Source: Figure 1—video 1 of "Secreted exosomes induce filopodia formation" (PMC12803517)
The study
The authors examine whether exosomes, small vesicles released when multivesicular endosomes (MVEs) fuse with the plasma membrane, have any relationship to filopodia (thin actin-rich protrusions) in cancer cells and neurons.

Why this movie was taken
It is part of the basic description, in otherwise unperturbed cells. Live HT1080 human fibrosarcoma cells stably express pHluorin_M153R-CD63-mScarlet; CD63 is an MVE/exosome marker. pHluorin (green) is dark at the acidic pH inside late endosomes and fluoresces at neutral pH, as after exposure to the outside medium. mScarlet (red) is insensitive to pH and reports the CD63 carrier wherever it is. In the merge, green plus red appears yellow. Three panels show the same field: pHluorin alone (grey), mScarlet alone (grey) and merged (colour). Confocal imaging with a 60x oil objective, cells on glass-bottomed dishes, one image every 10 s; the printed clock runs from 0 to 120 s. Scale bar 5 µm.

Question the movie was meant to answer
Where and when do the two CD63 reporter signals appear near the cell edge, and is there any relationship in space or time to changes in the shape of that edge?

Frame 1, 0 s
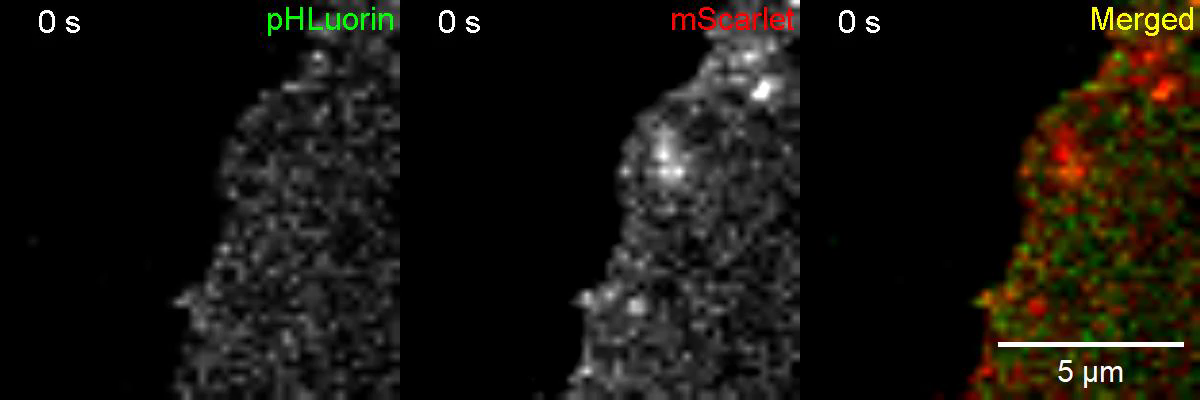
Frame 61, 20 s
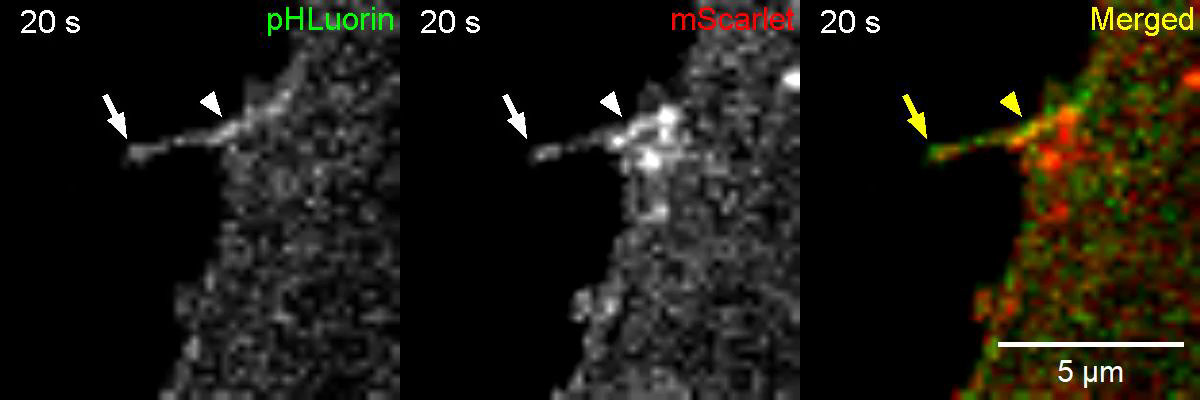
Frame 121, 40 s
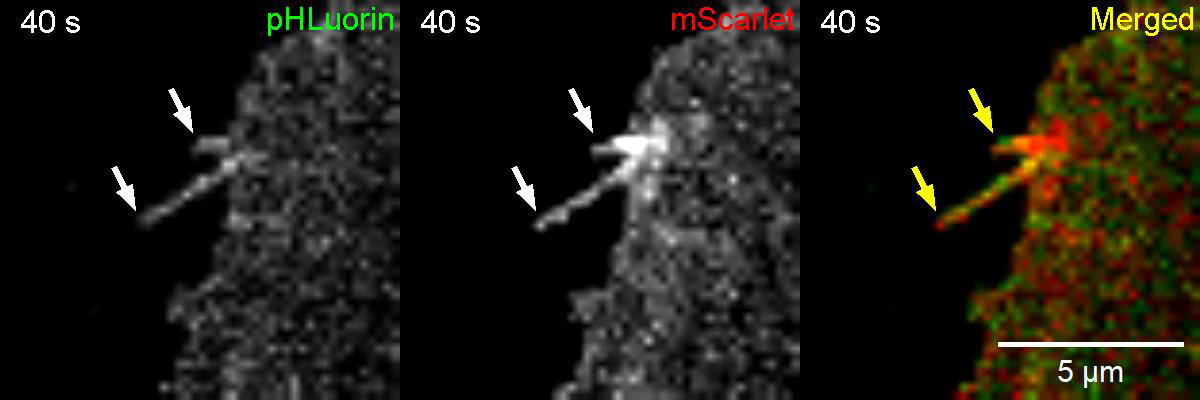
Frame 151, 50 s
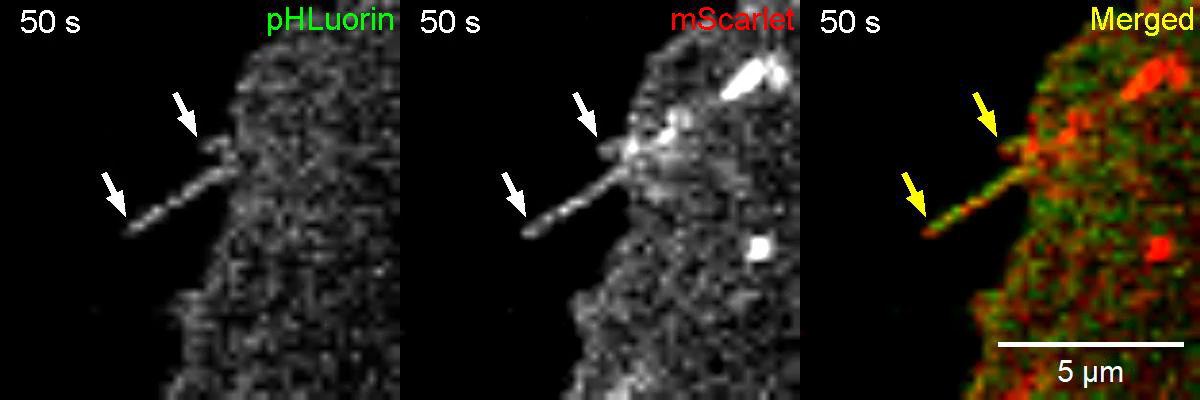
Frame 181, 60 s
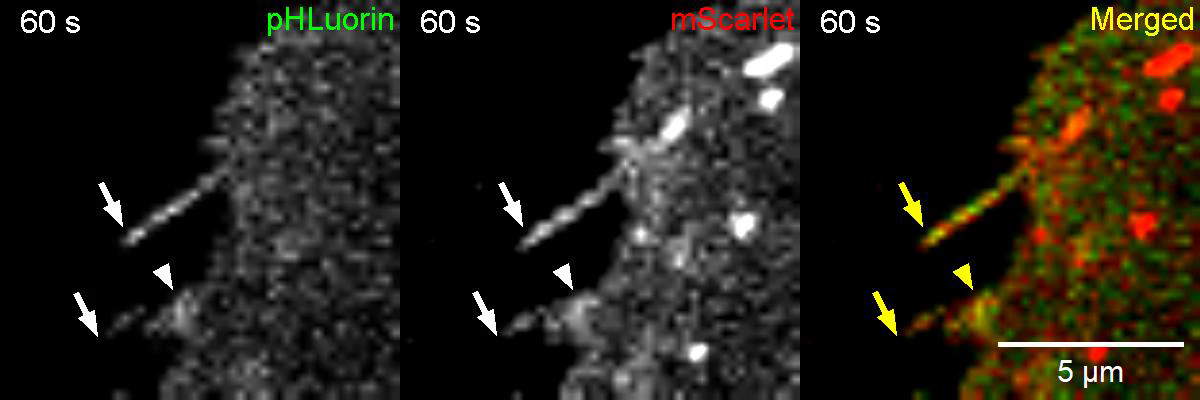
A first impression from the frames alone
Neutral-pH CD63 appears at the edge one sample before a process, twice within about 1 µm. Frames: at 10 s a compact pHluorin focus over weaker mScarlet lies on a smooth margin, and by 20 s a process about 2.5 µm long extends from that point. At 30 s a pHluorin-bright bulge lies beside its base, and by 40 s a second process projects there. Knowledge: pHluorin gain on an mScarlet-positive carrier at the membrane is the expected fusion signature, and exosomes can carry bioactive cargo. Inference: MVE fusion may supply exosomes, membrane or receptors that locally start or stabilise filopodia. The second case is not fully independent because it shares the same site. Chance, or a common upstream signal that steers both MVEs and actin, remains possible.

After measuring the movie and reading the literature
CD63 spot precedes one protrusion, not two
In this movie a bright spot of an exosome reporter appears one image before a thin protrusion in one of the three marked cases, not two, which the paper already reports, and the images cannot show whether a vesicle fused there or caused the protrusion.

Exosomes leave a cell when an internal compartment fuses with its surface. This reporter should turn from red to yellow then. The first reader saw yellow signal at the edge one image before a thin process, twice, and inferred that fusion supplies material that starts filopodia.

The tests that would settle this cannot be run here: there is no actin or plain membrane marker, no image between those 10 s apart, no other movie with this reporter, and only three marked events in one cell.

One of the two claimed leads survives, which is one of three marked cases. At 10 s a compact spot is the brightest unannotated pHluorin object listed (137; next 94; rim median 33), in front of a cluster of red carriers. By 20 s a process about 2.1 µm long leaves it. 

The second case fails. At 30 s the 'bulge' is already a projection with its own ridge. Over twelve analysis settings it stands 0.91-0.92 µm beyond the edge below it at 30 s and 0.99-1.07 µm at 40 s; even from the older local edge it is about 0.5 µm out. The third case, at 60 s, shows focus and process in the same image. This agrees with the paper's wording, 'immediately before or coincident with'. Some weaker edge foci have no process after them by eye, and one short process has no strong focus before it.

Whether the first spot is a fusion is undecided. Its green/red ratio, 1.0, looked like the process shaft, which suggested an early protrusion. A further check removed that argument: about a quarter of both shaft and lamella patches reach 1.0 (26% and 23%). Interior carriers are lower (0.24-0.34), but were selected for red. I put fusion at about 50%, an early fold or process at 35%, and chance or a shared cue at 15%. The group's 2015 paper raises membrane thickness for brighter ruffles.

None of the positive claim is new. Fig 1B prints these images with the same foci marked; Fig 1C-D give kymographs and a median 20 s lead from 420 kymographs in 46 cells. The 2020 reporter paper saw signal often before protrusion. Cause is argured in the source by depletion and vesicle rescue (Fig 2), not by this movie. Methods count only filopodia arising at fusion sites soon after, and the Discussion gives no caveat on that timing. What is left is a small caution about sampling.

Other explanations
1. Early process, fold or ruffle seen before it lengthens (about 35%). For: case 2's bright bulge IS an early projection; focus colour is within the shaft range; PMC4435734 notes more pHluorin-CD63 in ruffled-back membrane, possibly thickness. Against: the 10 s focus is compact, lies next to MVEs, and shows no projection. The colour match is weak evidence since lamella overlaps equally.
2. A process already present out of the single confocal plane (part of the 35%). For: 2.1 µm appears in one interval, extends as a line inside the margin, and changes angle by 30 s. Against: nothing elongated at 10 s.
3. Chance or a common cue steering MVEs and actin (about 15%). For: the MVE cluster is there from 0 s; weak foci without a process and a process without a strong prior focus exist; the Methods count only filopodia arising at fusion regions soon after. Against: same place, next image, strongest focus.
4. Noise or display artefact: rejected for case 1.

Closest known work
Nearest: PMC12803517 (source, opened): same movie and claim, quantified; nothing positive is left as new. PMC7190671 (opened in passages): same reporter and cell line at 10 s intervals, MVBs fuse at protruding edges and reporter appears 'often before membrane protrusion'; differs in not timing single filopodia in the passages read. It cites fusion preceding adhesion by 1-2 min. PMC4435734 (opened in passages): pHluorin-CD63 not enriched in initial flat lamellipodia but brighter in ruffles, possibly from thickness; the source says filopodia near secretion sites were often seen there. PMC6080937 and PMC5839777 (search entries only, checks, not opened): CD63 or tetraspanin pHluorin fusion assays.

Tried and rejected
Green/red ratio as a test of fusion versus surface membrane: I first read the focus/shaft match as evidence for an early process; a check shows lamella disks overlap equally, so it does not discriminate. Noise, repeated images and display scaling as the source of case 1: rejected. First peak search was contaminated by burned-in arrows, redone with masking; leftover mask peaks with equal channel values ignored. Leftmost-edge tracing hit arrowheads, replaced by tracing outward from the cell. Fixed-pixel rise from 0 to 10 s is inflated by edge advance. No count of all foci was scored blind; 'no process after' is by eye. Displayed intensities may be processed, so ratios are not pH.

